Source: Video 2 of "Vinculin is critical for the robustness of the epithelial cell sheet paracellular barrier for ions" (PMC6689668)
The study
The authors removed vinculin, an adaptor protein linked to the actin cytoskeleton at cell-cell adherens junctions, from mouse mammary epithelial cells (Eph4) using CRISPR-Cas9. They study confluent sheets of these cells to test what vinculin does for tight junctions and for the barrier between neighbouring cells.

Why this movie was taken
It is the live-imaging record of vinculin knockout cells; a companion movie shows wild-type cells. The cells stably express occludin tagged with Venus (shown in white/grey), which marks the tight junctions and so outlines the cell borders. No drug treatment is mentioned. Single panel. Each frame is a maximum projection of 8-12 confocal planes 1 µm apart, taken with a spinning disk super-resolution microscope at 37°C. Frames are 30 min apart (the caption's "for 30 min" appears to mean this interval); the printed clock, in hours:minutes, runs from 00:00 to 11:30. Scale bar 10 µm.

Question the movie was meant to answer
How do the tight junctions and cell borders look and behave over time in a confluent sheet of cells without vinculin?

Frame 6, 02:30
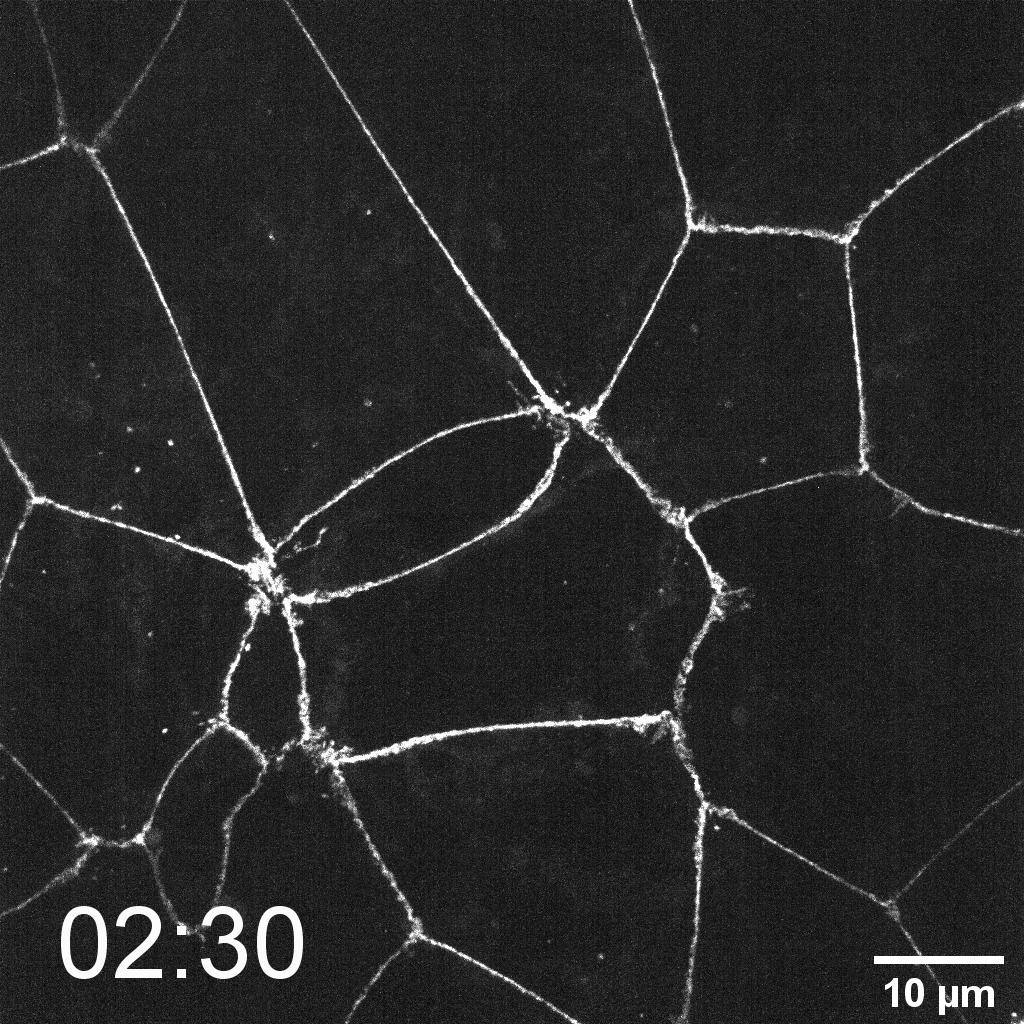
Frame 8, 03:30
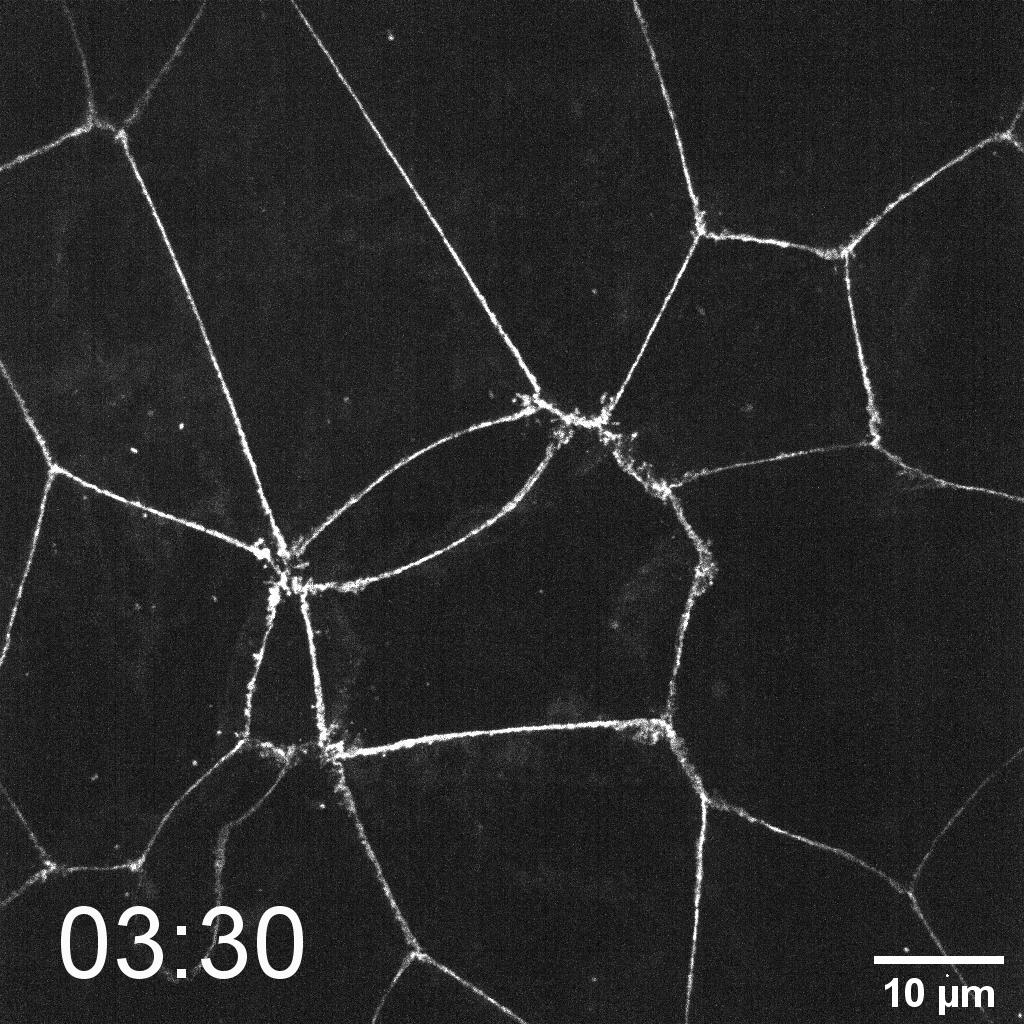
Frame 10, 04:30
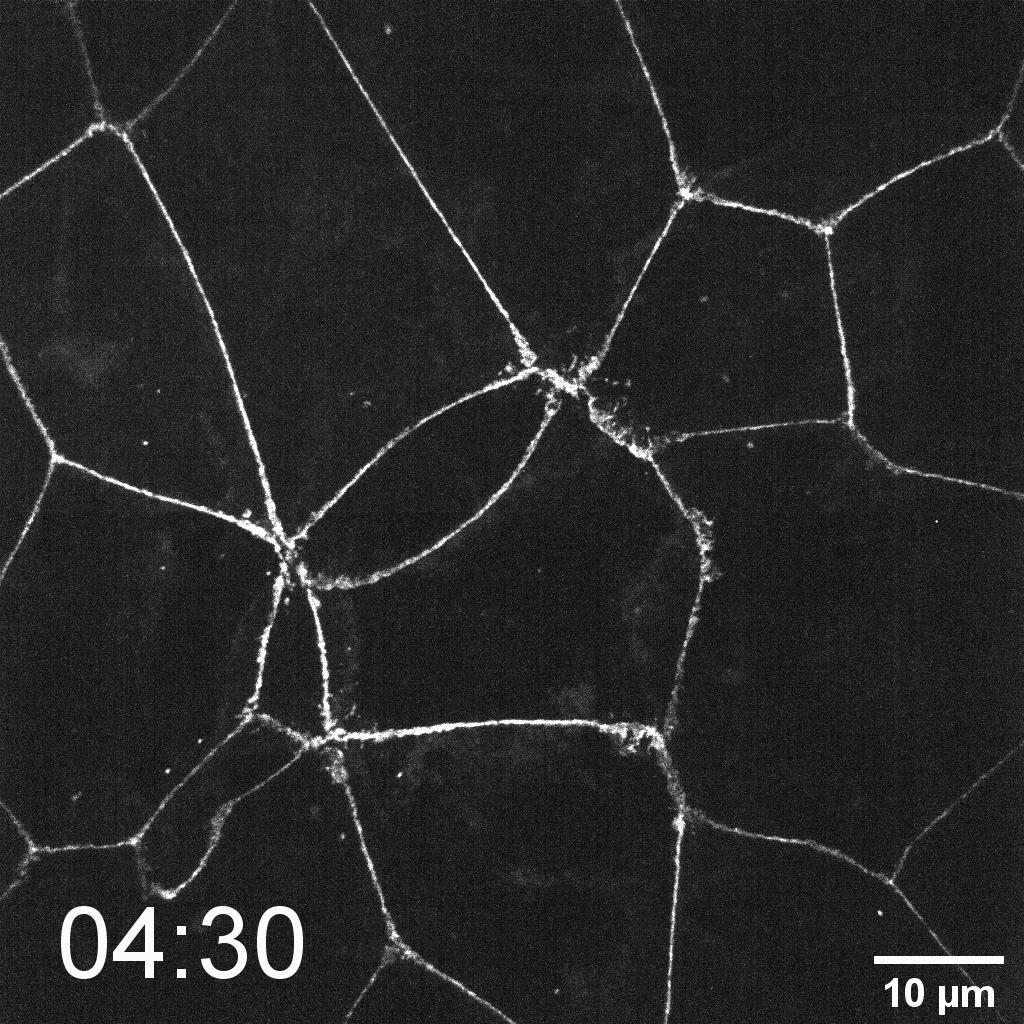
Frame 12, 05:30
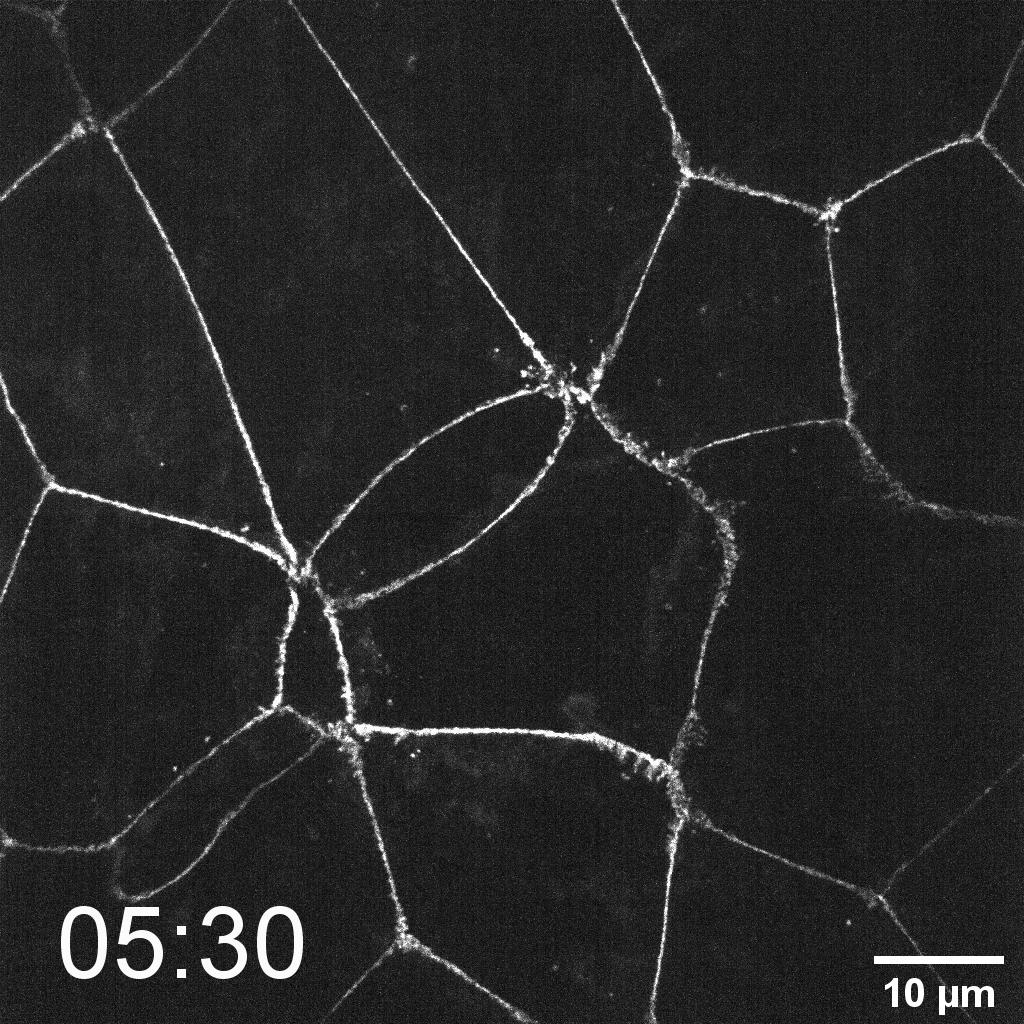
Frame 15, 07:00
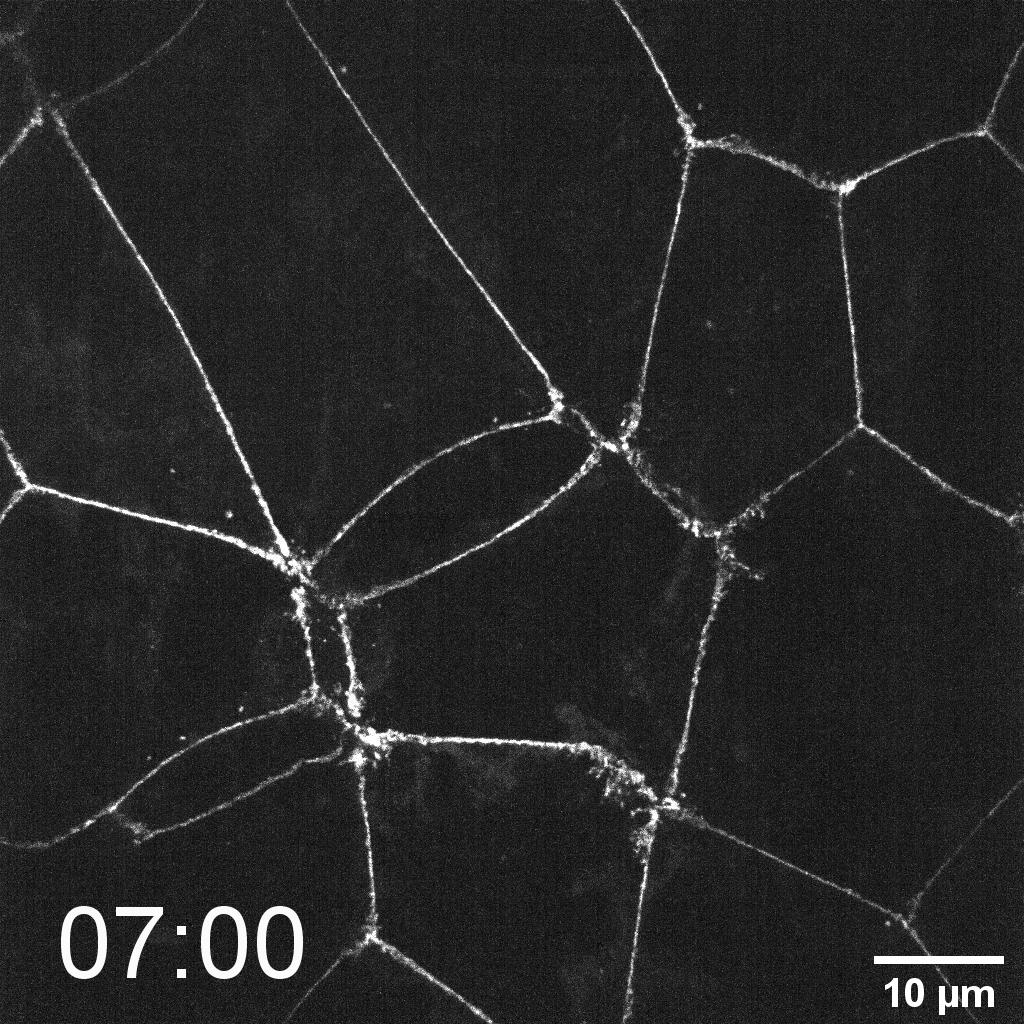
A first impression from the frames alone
Occludin spikes on three separate borders point mostly away from the same cell, opposite the faint bands. Seen: far-side spikes point into the outer neighbour (02:30, 04:30), the upper-corner comb into the neighbour above (04:30), and the lower-border comb and threads into the cell below (05:30-10:00). On the far and lower sides, the faint bands lie on the central-cell side. The notes record one-sided combs separately, not a rule for one cell. Inference: spike direction could depend on cell identity, such as stronger actin pull from the neighbours, or on membrane slant, with the junction dragged outward and spikes pointing the way of the pull. The small cell's ring lies on the same side as its late spikes, so the slant version may not be general.

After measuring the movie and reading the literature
One-sided junction spikes around one vinculin-less cell
In one movie of cells lacking vinculin, three borders of one cell grew fine tight-junction spikes that mostly pointed out into its neighbours for hours, but this is one cell, a fourth border did not follow, and the cause could not be tested.

The tests that would decide the cause (depth sections, actin or force imaging, mosaic sheets, a second knockout movie) cannot be run on these data. What follows concerns three borders of one cell in one movie.

In this vinculin-knockout sheet, occludin at some borders frays into combs of short threads. The first reader saw that on three borders the threads point away from one central cell, with faint bands on the opposite side.

The direction is real. I followed the cells, straightened each border and compared bright material on its two sides. The lower border carried about seven times more outside than inside and was outward in 23 of 24 frames; the upper-corner and far-side borders were about eight- and four-fold outward. The upper-corner comb is on the central cell's own border. In randomly flipped strips, 21 of 21 with a clear direction pointed outward, with six of 27 unclear; one strip from a fourth border pointed inward. These are repeated looks, so they show persistence, not independent events. The lower border reverses in the last frame.

'Opposite the faint bands' holds throughout only on the far side (24 of 24 frames). On the lower border the haze lies mainly on the spike side until 08:00 and then crosses. The spikes nevertheless stay outward for about two more hours. Sloping walls flattened in projection could contribute, but haze position does not consistently predict spike side.

A rule of cell identity is not established. The upper-right cell receives spikes from the central cell but sends them into the cell above, and several other borders show no side. The central cell's consistency is unlikely by chance taken alone (p about 0.01), but not after allowing for its selection (p 0.12-0.27 in four settings, 0.03 in one). Border motion and relative area do not predict direction; curvature does weakly; a radial trend cannot be separated because the cell sits near the image centre. Some automatic borders were wrong, so these tests are weak.

The paper reports the distortion, shows one end of the lower comb in Fig 3B, and ladder-like expanded junctions in Fig 1E. I found no statement about direction. Perpendicular tight-junction spikes, sided junctions under unbalanced pulling and uptake of junction pieces into one neighbour are known. Wild type shows no comparable combs by eye, and my automatic comparison failed. This is a new case of a known kind, cause open.

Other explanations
1. Membrane slant in flattened stacks (about 30%, a form of the local reading). For: 8-12 planes at 1 um are projected into one; on 11|16 haze and spikes share a side in frames 1-17. Against: on 11|12 haze is opposite the spikes in 24 of 24 frames; on 11|16 spikes stay strongly outward in frames 18-22 (77-140 out v 6-18 in) after haze has crossed, turning even or reversed only at 23-24. Whether haze marks slant is itself untested.
2. Unequal pull at each border (about 35%, the other local form). For: far-side spikes sit on an outward kink. Against: no force or actin channel; motion does not follow.
3. Central-cell identity rule (about 15-20%). For: 21 of 22 directional blind calls outward. Against: weak after selection correction; one cell only; 9|11.
4. Curvature: weak (uncentred r 0.23, p 0.002, sign agreement 57%); far side bulges toward its spikes, 11|16 away from them.
5. Motion: none (r 0.06, p 0.27-0.35); 11|16 moves toward its spikes, 11|8 and 11|12 away.
6. Radial optical or sheet-doming effect: r 0.43, p 0.003, NOT excluded, because cell 11 is near the image centre; no fixed x or y direction.
7. Relative apical area: none (r -0.02).
8. Cross-over endocytosis into a neighbour (about 10%): detached puncta below 11|16 would fit; all cells are labelled, so untestable.
Tests 4-7 used 37-60 border labels, some with segmentation errors, so their nulls are weak.

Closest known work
Nearest opened: PMC4962485 (by keyword): 'tight-junction spikes' in alveolar cells, actin-associated, perpendicular to the junction, sites of vesicle budding, linked to leak. Same structure type; cause (claudin-5/alcohol) and cell type differ; no one-cell direction rule in the passages read.
PMC6689668 (source, opened): same movie and combs; direction not scored.
PMC4947187 (by keyword): asymmetric focal adherens junctions in endothelium under unbalanced pulling, pacsin2 on the trailing end. Same idea of sidedness; different junction, vinculin present.
PMC5557494 (by keyword): claudins/occludin endocytosed across into a neighbour; Matsuda 2004 seen only as its reference 19, not opened.
Abstract only: PMC8437435, one-sided endothelial junction protrusions; PMC3142163, movements orthogonal to the zonula adherens.
Left as new: only a measured, hours-long side preference of spikes on three borders of one vinculin-knockout cell.

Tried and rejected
First segmentation was too slow; a check failed on RGB images. The automatic spike count over all borders is contaminated by missed borders, puncta and the clock (seen), so whole-sheet tests are only supportive; the blind strips of a check carry the claim. The first haze measure mixed in spike blur and was redone in spike-free columns. The WT texture comparison was discarded because the clock dominates it. Motion, area and image-axis explanations showed no relation; the radial one stays confounded.

